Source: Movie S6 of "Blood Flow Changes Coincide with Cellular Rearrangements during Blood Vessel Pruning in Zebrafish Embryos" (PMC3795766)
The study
The authors film a small set of vessels in the eye of living, anaesthetised zebrafish embryos to learn how endothelial cells behave while a young vascular network is remodelled, and test the role of blood flow by altering vessels or heartbeat.

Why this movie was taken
It is a laser ablation experiment. The Nasal Ciliary Artery (NCA), a sprout that normally connects to the Cranial Division of the Internal Carotid Artery (CrDI), was ablated at 32 hpf on one side of the embryo; the other side served as control. The ablated side is shown in a single panel. Embryos are Tg(kdrl:H2B-EGFP)mu122; Tg(kdrl:Hsa.HRAS-mCherry)s916: endothelial nuclei green, endothelial membranes red. Labels in the opening frame point to the CrDI (curved vessel at left) and the site of the missing NCA. Related figure: lateral view, anterior left, dorsal up. Confocal stacks, 34–48 hpf, by the methods every 15 min at 28.5°C; nearby vessels may be cropped away. No clock or scale bar is visible in the frames seen.

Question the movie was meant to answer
What happens to the CrDI and its endothelial cells over time when the NCA is missing?

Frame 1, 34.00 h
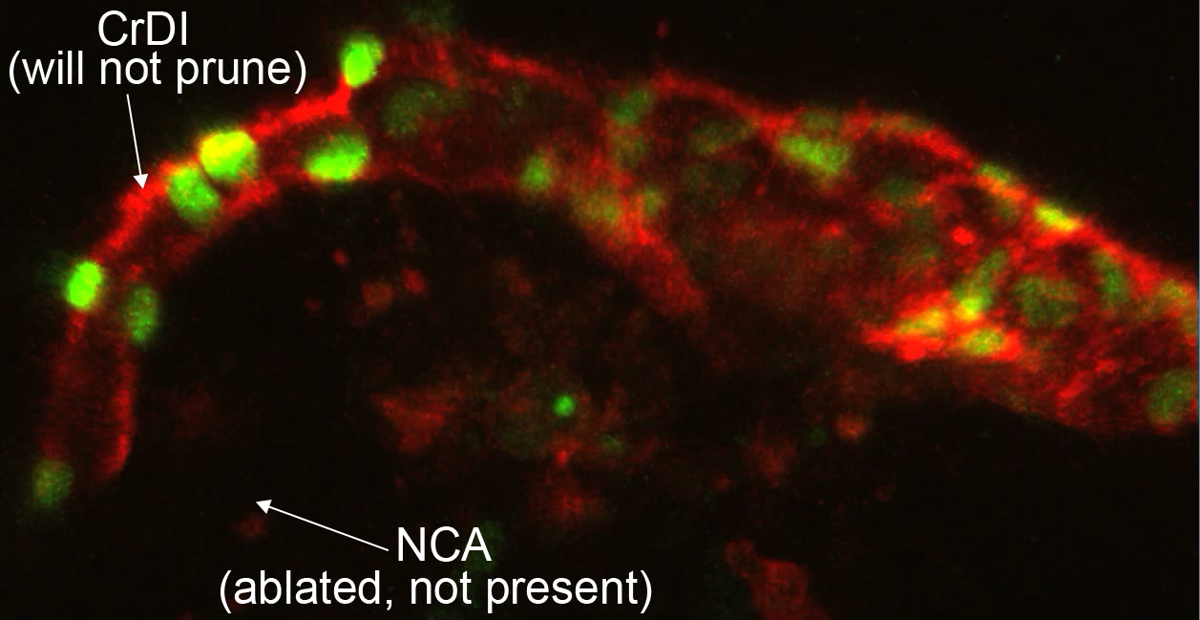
The CrDI is a young artery arching over the eye, built as a tube of endothelial cells around a lumen. Membrane-tethered mCherry outlines its walls, and H2B-EGFP marks each endothelial nucleus so that cells can be counted and followed. In other zebrafish embryos, the NCA forms when a sprout from the primordial midbrain channel (PMBC), behind the eye, grows forward and joins the CrDI at about 31–33 hpf (PMC4406013), giving blood a second route. In remodelling networks generally, such a new connection can reduce flow through a neighbouring segment, whose lumen then collapses while its cells move into adjoining vessels rather than mostly dying. Removing the NCA at 32 hpf asks whether the CrDI still prunes without that connection; "will not prune" is the authors' label, not something this frame can show.

Two hours after ablation, the CrDI is a continuous, apparently open tube: two membrane-lined walls run around the curve with a dim space between them, and nuclei sit along both, so several cells share its circumference. Flow itself is unlabelled, so perfusion is only probable. Two nuclei lie side by side in the arch; they could be recent daughters or simply neighbours. No vessel occupies the NCA site. The scattered membrane signal and small, compact histone-positive spot beneath the arch may be ablation remnants, but could also be other cells. Toward the posterior, the CrDI joins a broader, cell-rich vascular region, by position probably the PMBC, the side from which any replacement sprout would be expected.

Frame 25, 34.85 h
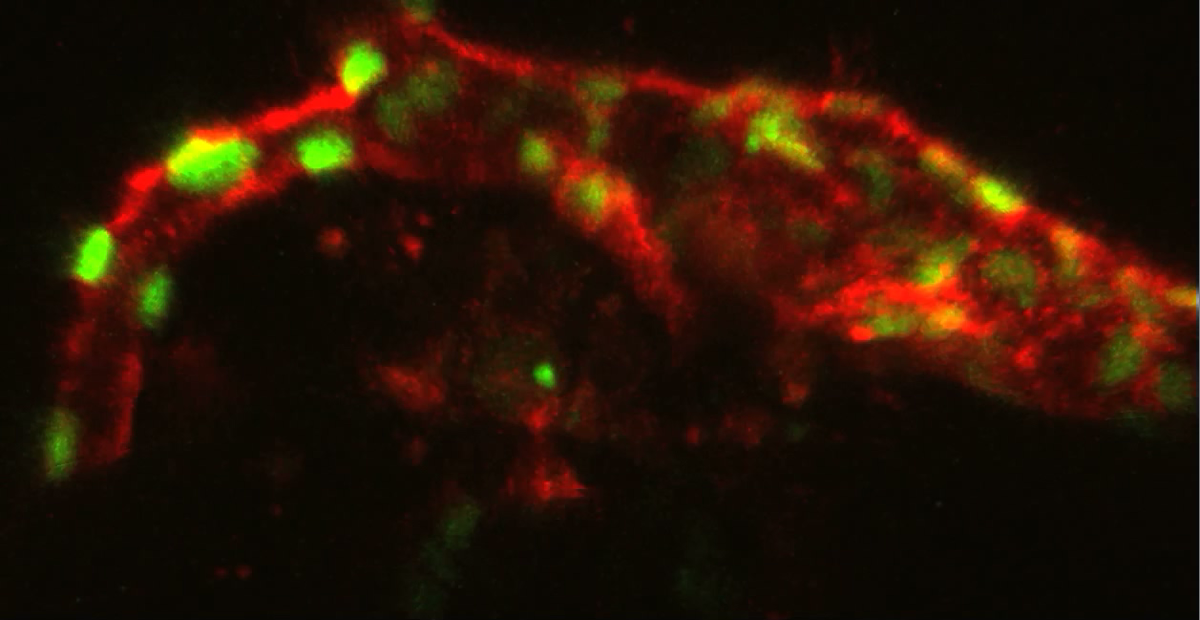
The CrDI keeps its tubular form through this interval, with no sign yet of pruning. Both membrane-lined walls still run around the arch with a dim space between them. The same endothelial cells can be accounted for, with no clear division, loss or departure, so the wall has neither begun to empty nor narrowed consistently. Continued flow through the only available route probably holds the lumen open, though flow remains unseen.

Its cells are not static. The two neighbouring nuclei now overlap as one elongated signal, more likely through sliding or a changed projection than fusion. Nuclei in the free limb sit closer to the arch, which could be slow migration. However, the posterior vessels have moved anteriorly as a group, so head growth or embryo drift explains part of this, and a single acquisition step cannot separate them.

Posterior endothelial membranes form a longer, streakier band, and fine filopodia-like projections extend from the dorsal edge, suggesting active remodelling there. No vessel has regrown at the NCA site.

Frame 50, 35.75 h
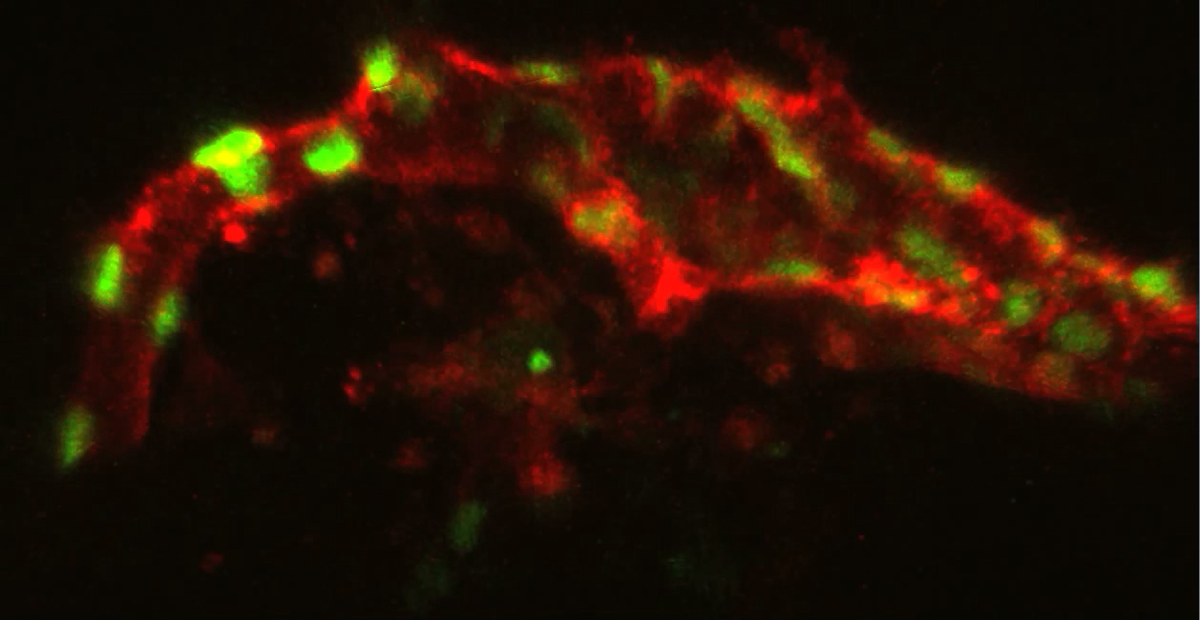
The CrDI is still an open tube almost four hours after ablation. Its walls stay apart around the arch and free limb, and the same endothelial nuclei remain, with no division, departure or narrowing. The overlapping pair now resolves into two nuclei, one flattened along the outer wall and one reaching across the tube, which supports sliding or projection over fusion. The arch and limb nuclei mostly shifted posteriorly together, so drift or head growth explains more of their movement than I first allowed, and directed migration remains unproven.

The posterior vessels change more. The gap between the descending wall and the posterior band is bridged by membrane, then a bright triangular junction forms there. Endothelial cells are probably extending and making contact, although a shift in depth could contribute. Broader protrusions replace the fine ones dorsally. The bright membrane spot just beneath the arch, new against the inner wall, could be a bleb, a fragment or passing debris. The NCA has not regrown.

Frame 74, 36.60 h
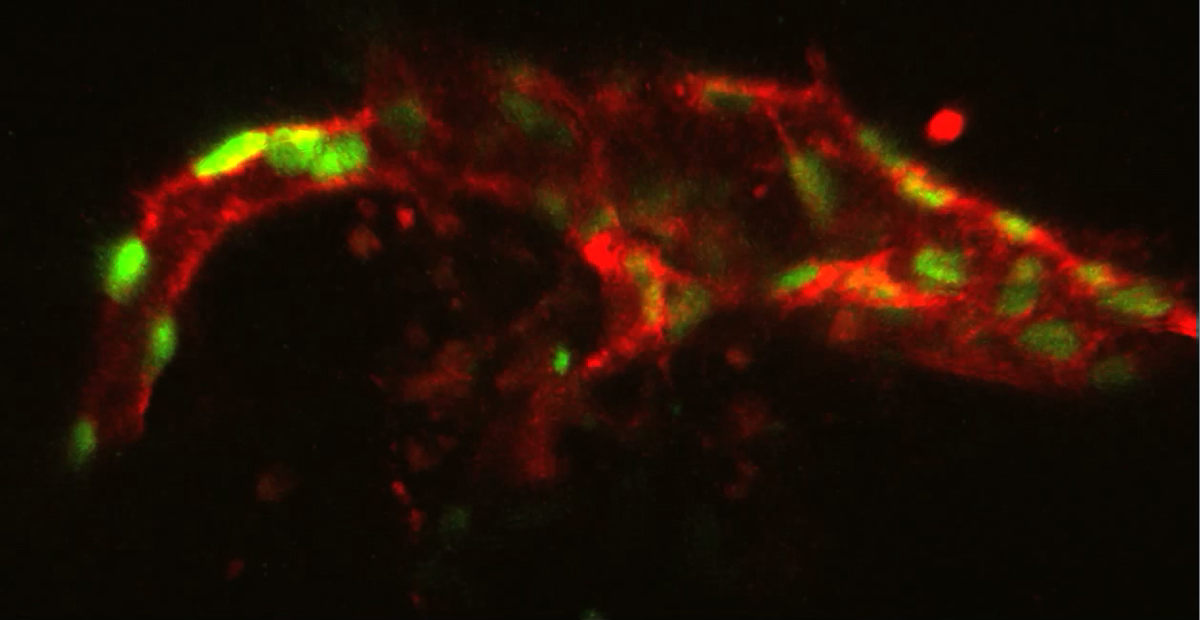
The CrDI still shows no pruning at 36.6 h: both walls stay separated by a dim, probably open lumen around the arch and free limb, where the same nuclei persist. Its cells are rearranging, though. The nucleus that reached across the tube now sits against its posterior neighbour, probably by sliding along the wall, and the other stays flattened along the outer wall. The bright dorsal nucleus just posterior to them fades, more likely by changing depth than by dying, since the dorsal membrane there also dims.

The junctional endothelial cell beneath the posterior network has sent a tapering process anteroventrally toward the compact histone spot, and this process then becomes thicker and brighter-tipped. It may be sprouting. The NCA itself normally forms as a sprout growing forward from this posterior side to the CrDI (PMC4406013), so a renewed sprout along that route is possible, but it has no visible lumen and does not reach the CrDI, so the connection is not restored. Meanwhile, the membrane bridge behind this cell thins and dims, so the contact I described earlier may have been transient or may have shifted in depth.

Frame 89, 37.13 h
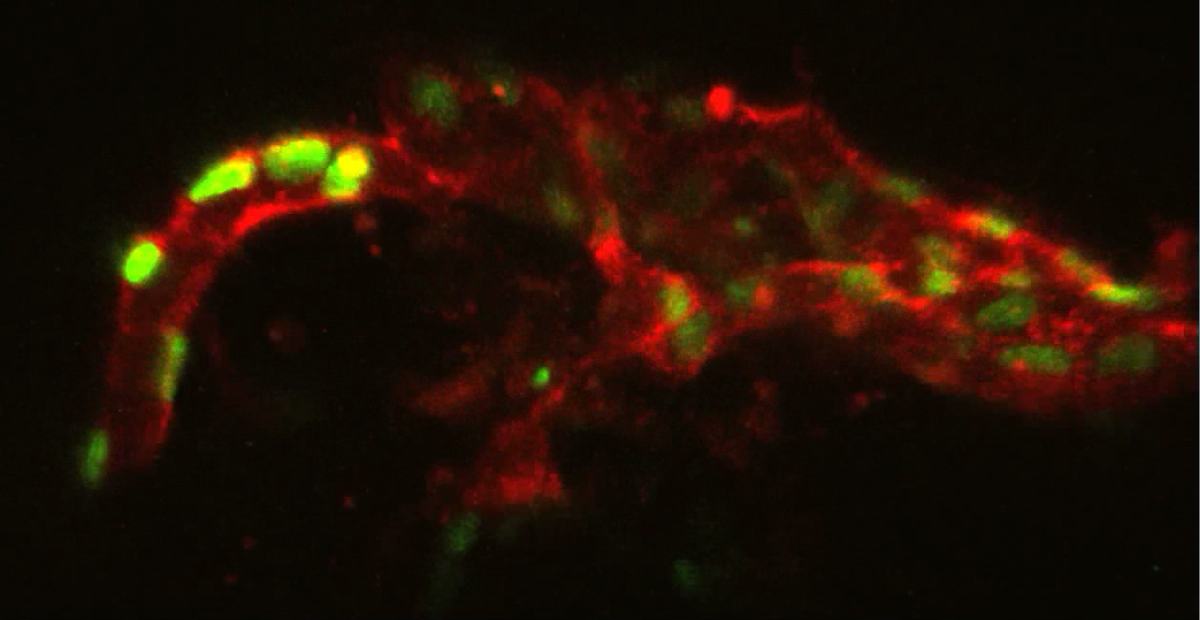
The CrDI still does not prune: its walls stay apart around a dim lumen, and the same endothelial nuclei remain in the arch and free limb. A compact mCherry-rich body appears beside the posterior arch nucleus and then overlaps it. It could be a bleb, a fragment or a visiting phagocyte, but the nucleus remains intact, so this is not evidence of endothelial death.

The posterior network reconnects. The leading endothelial nucleus moves anteriorly toward the junctional cells by more than its neighbours do, and membrane spans the gap that had opened briefly, consistent with migration and renewed contact. Two nuclei separate at the junction, but two were already distinguishable at 36.6 h, so division need not be invoked.

The junctional process now runs past the histone spot into a broader, brighter membrane patch. It may be spreading its tip or meeting another cell, since faint nuclei lie nearby. It does not join the CrDI, so the NCA connection remains absent.

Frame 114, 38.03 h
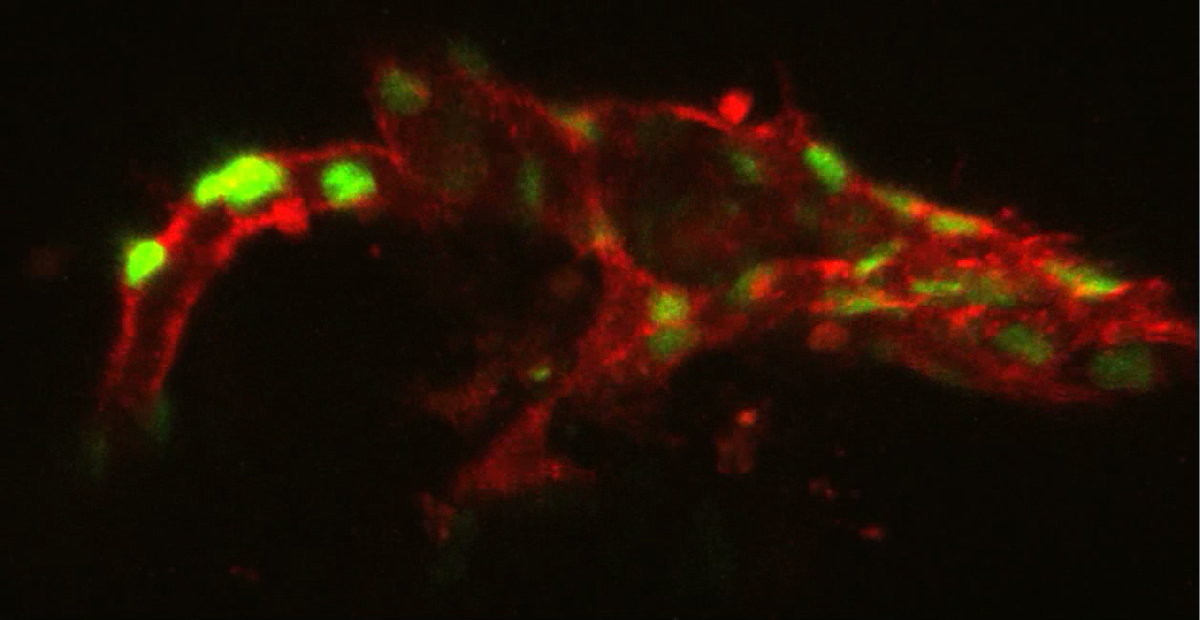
The CrDI stays open while its endothelial cells rearrange: both walls still line a dim space through the arch and free limb. Two arch nuclei draw together until their histone signals merge, while the posterior one rounds up and separates from them, consistent with cells sliding along a shared wall. Projection could create the overlap, so fusion is not implied. The mCherry-rich body no longer covers that intact posterior nucleus. A similar round body appears at the inner wall, then becomes an irregular thickening there. This favours a mobile fragment or visiting phagocyte, or a changing membrane bleb, over a dying endothelial cell.

In the free limb, the inner-wall nucleus moves away from the arch while the nearest arch nucleus barely shifts, suggesting independent migration. Both limb nuclei also fade, so leaving the imaged depth is an alternative.

The dorsal posterior membranes now outline a clearer loop, and the junctional process broadens into its ventral patch. These cells may be consolidating contacts, but none visibly restores the NCA-CrDI connection.

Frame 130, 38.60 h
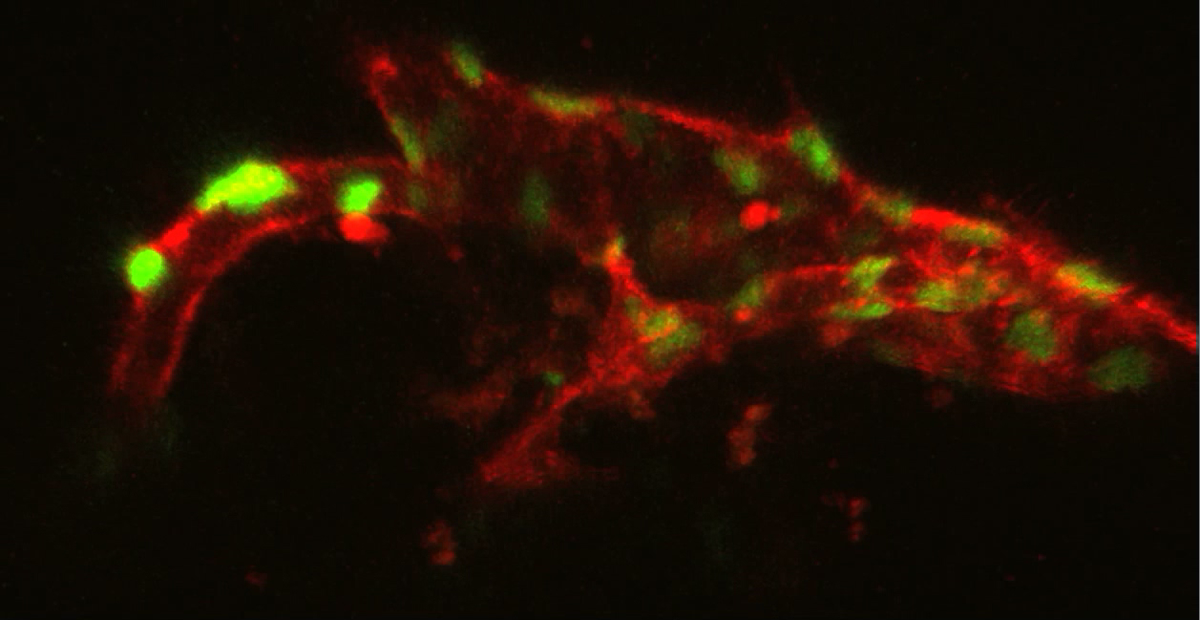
The CrDI remains open more than six hours after ablation, and its walls look smoother and can be followed from the arch to the posterior junction, although the tube is no wider than before. The merged arch nuclei lengthen along the outer wall, while the posterior nucleus becomes smaller and more elongated; turning or flattening could explain this, and it stays intact. No arch nucleus leaves or divides.

The inner-wall thickening disappears as a compact mCherry-rich body appears on the abluminal side, beneath the posterior nucleus. If it is the same body, it moved along the wall in one acquisition step, favouring a mobile phagocyte or fragment over a fixed bleb. A similar body leaves the dorsal edge and one appears within the posterior network.

Dorsal endothelial nuclei now lie flattened along their membranes, but the descending side of the loop dims into a short, nucleus-tipped stub. This weakens my consolidation reading: the contact either retracted or left the imaged depth. The ventral process also narrows, probably retracting part of its spread tip, and still does not reach the CrDI.

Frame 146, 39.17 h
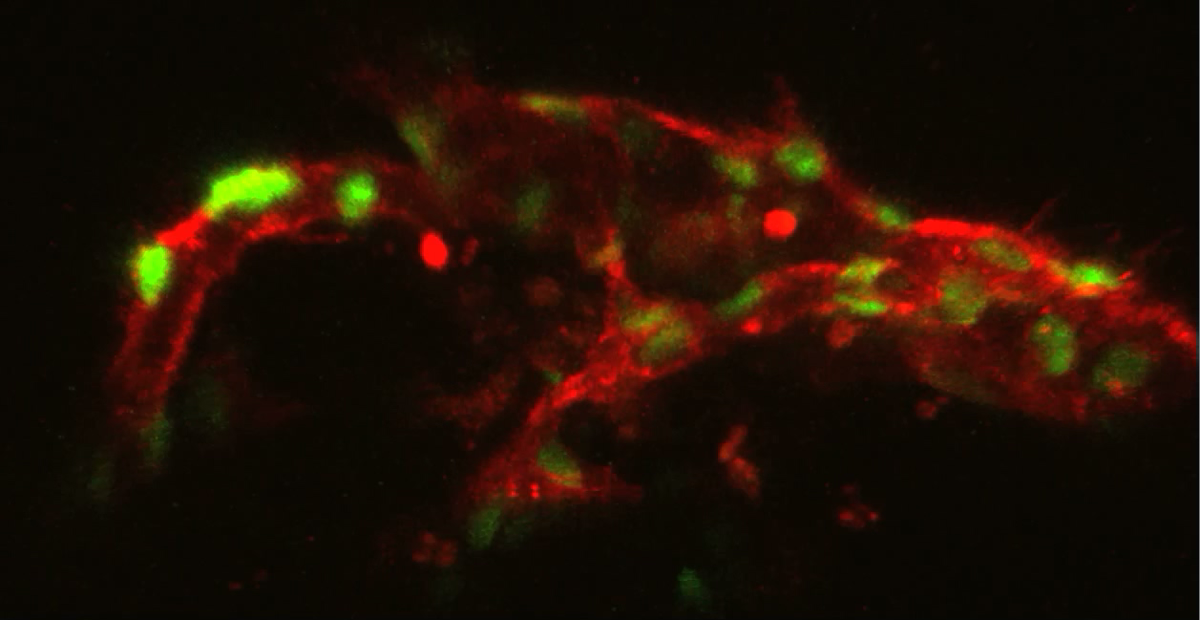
The CrDI still does not prune: both walls persist around the arch and free limb, and the arch nuclei remain along them. The anterior nucleus lengthens along the outer wall, while the posterior one becomes rounder and dimmer but stays intact. More membrane signal fills the space in the free limb, but its outer width hardly changes, so this is not convincing collapse.

The mCherry-rich body beneath the posterior nucleus is gone, and a similar compact body lies free of the wall farther posteriorly. If it is the same one, a mobile phagocyte or drifting fragment fits better than an endothelial bleb.

Two nuclei appear at the ventral membrane patch, so it probably contains its own endothelial cells in contact with the junctional process; this weakens my reading of a retracting tip. Other ventral nuclei appear as the dorsal anterior edge fades, so a shift in imaged depth is likelier than sudden migration or division. Fine filopodia-like projections extend from the posterior dorsal wall, but no vessel restores the NCA connection.

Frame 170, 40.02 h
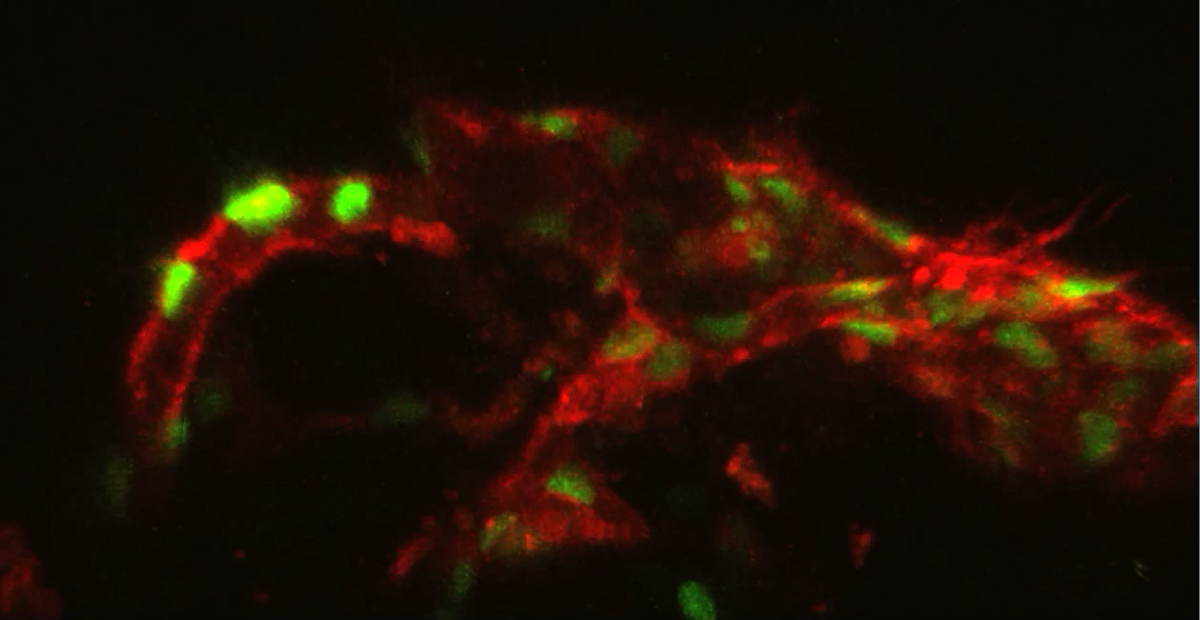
The CrDI remains open eight hours after ablation. Its walls again bracket a clear, dim lumen in the free limb, so the extra membrane signal there was transient and not the start of collapse. The merged arch nuclei shorten and the anterior one tilts along the wall. The posterior nucleus turns patchy, then compact and brighter. Chromatin condensation is possible, but rotation or depth would suffice, and it neither divides nor fragments.

A thin membrane flap beneath the arch is no longer distinct from the inner wall, perhaps retracted. The free mCherry-rich body becomes lobed, then elongates along that wall, which fits a deformable phagocyte better than inert debris, though its identity is unproven.

Posterior endothelial cells extend longer filopodia-like projections, and the ventral patch fills into a broader sheet. A faint strand with a dim nucleus now spans beneath the arch, between the free limb and the ventral network. It could be a new endothelial process, but other structures appear simultaneously, so a deeper vessel entering view is likelier. With no visible lumen, it does not establish NCA regrowth.

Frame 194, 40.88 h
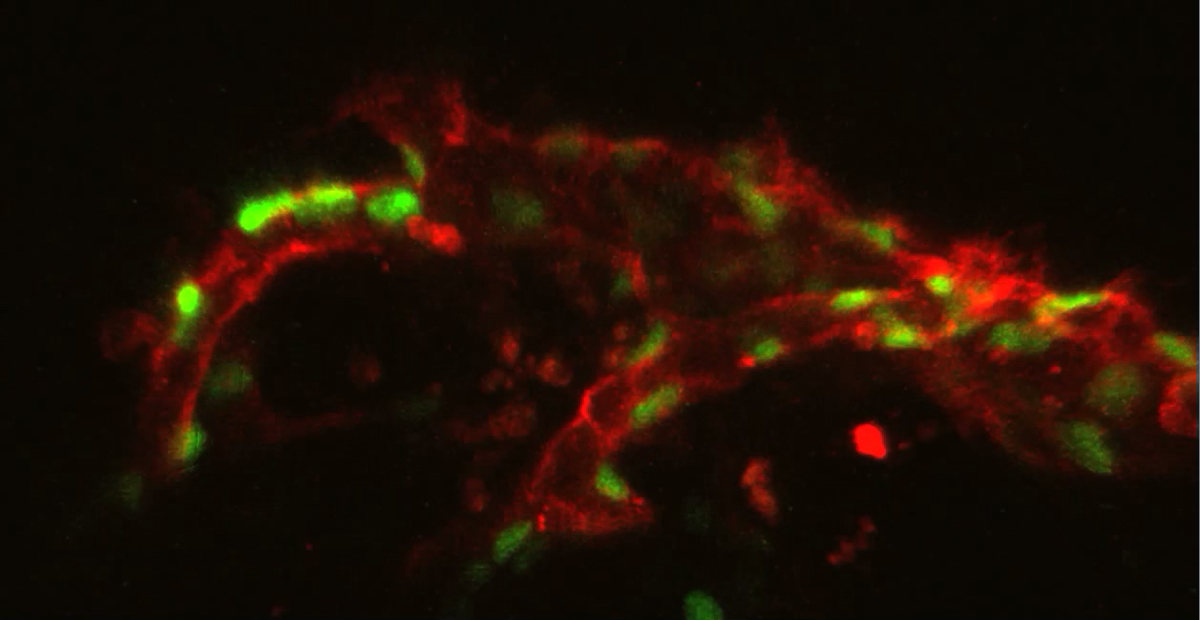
The CrDI still does not prune. Its inner and outer walls stay apart nearly nine hours after ablation, although the outer wall of the free limb has become fainter. The arch cells redistribute along the tube: their merged nuclei spread along the outer wall and resolve into two, while the posterior nucleus shifts farther posteriorly and enlarges again. This supports sliding over fusion and makes mitotic condensation of that nucleus unlikely. The limb nucleus is now compact with a dim tail, from tilting or overlap with a second nucleus.

A dorsal endothelial cell spreads a membrane sheet anteriorly, its nucleus now touching the posterior arch. That nucleus was faintly visible before, so a depth shift contributes.

At the posterior junction, paired nuclei move apart and membranes outline a dim space, so lumen opening is plausible there. An mCherry-rich body, perhaps a phagocyte, reaches the limb's outer wall, and others gather beneath the arch. The faint strand there persists without a visible lumen, so NCA regrowth remains unsupported.

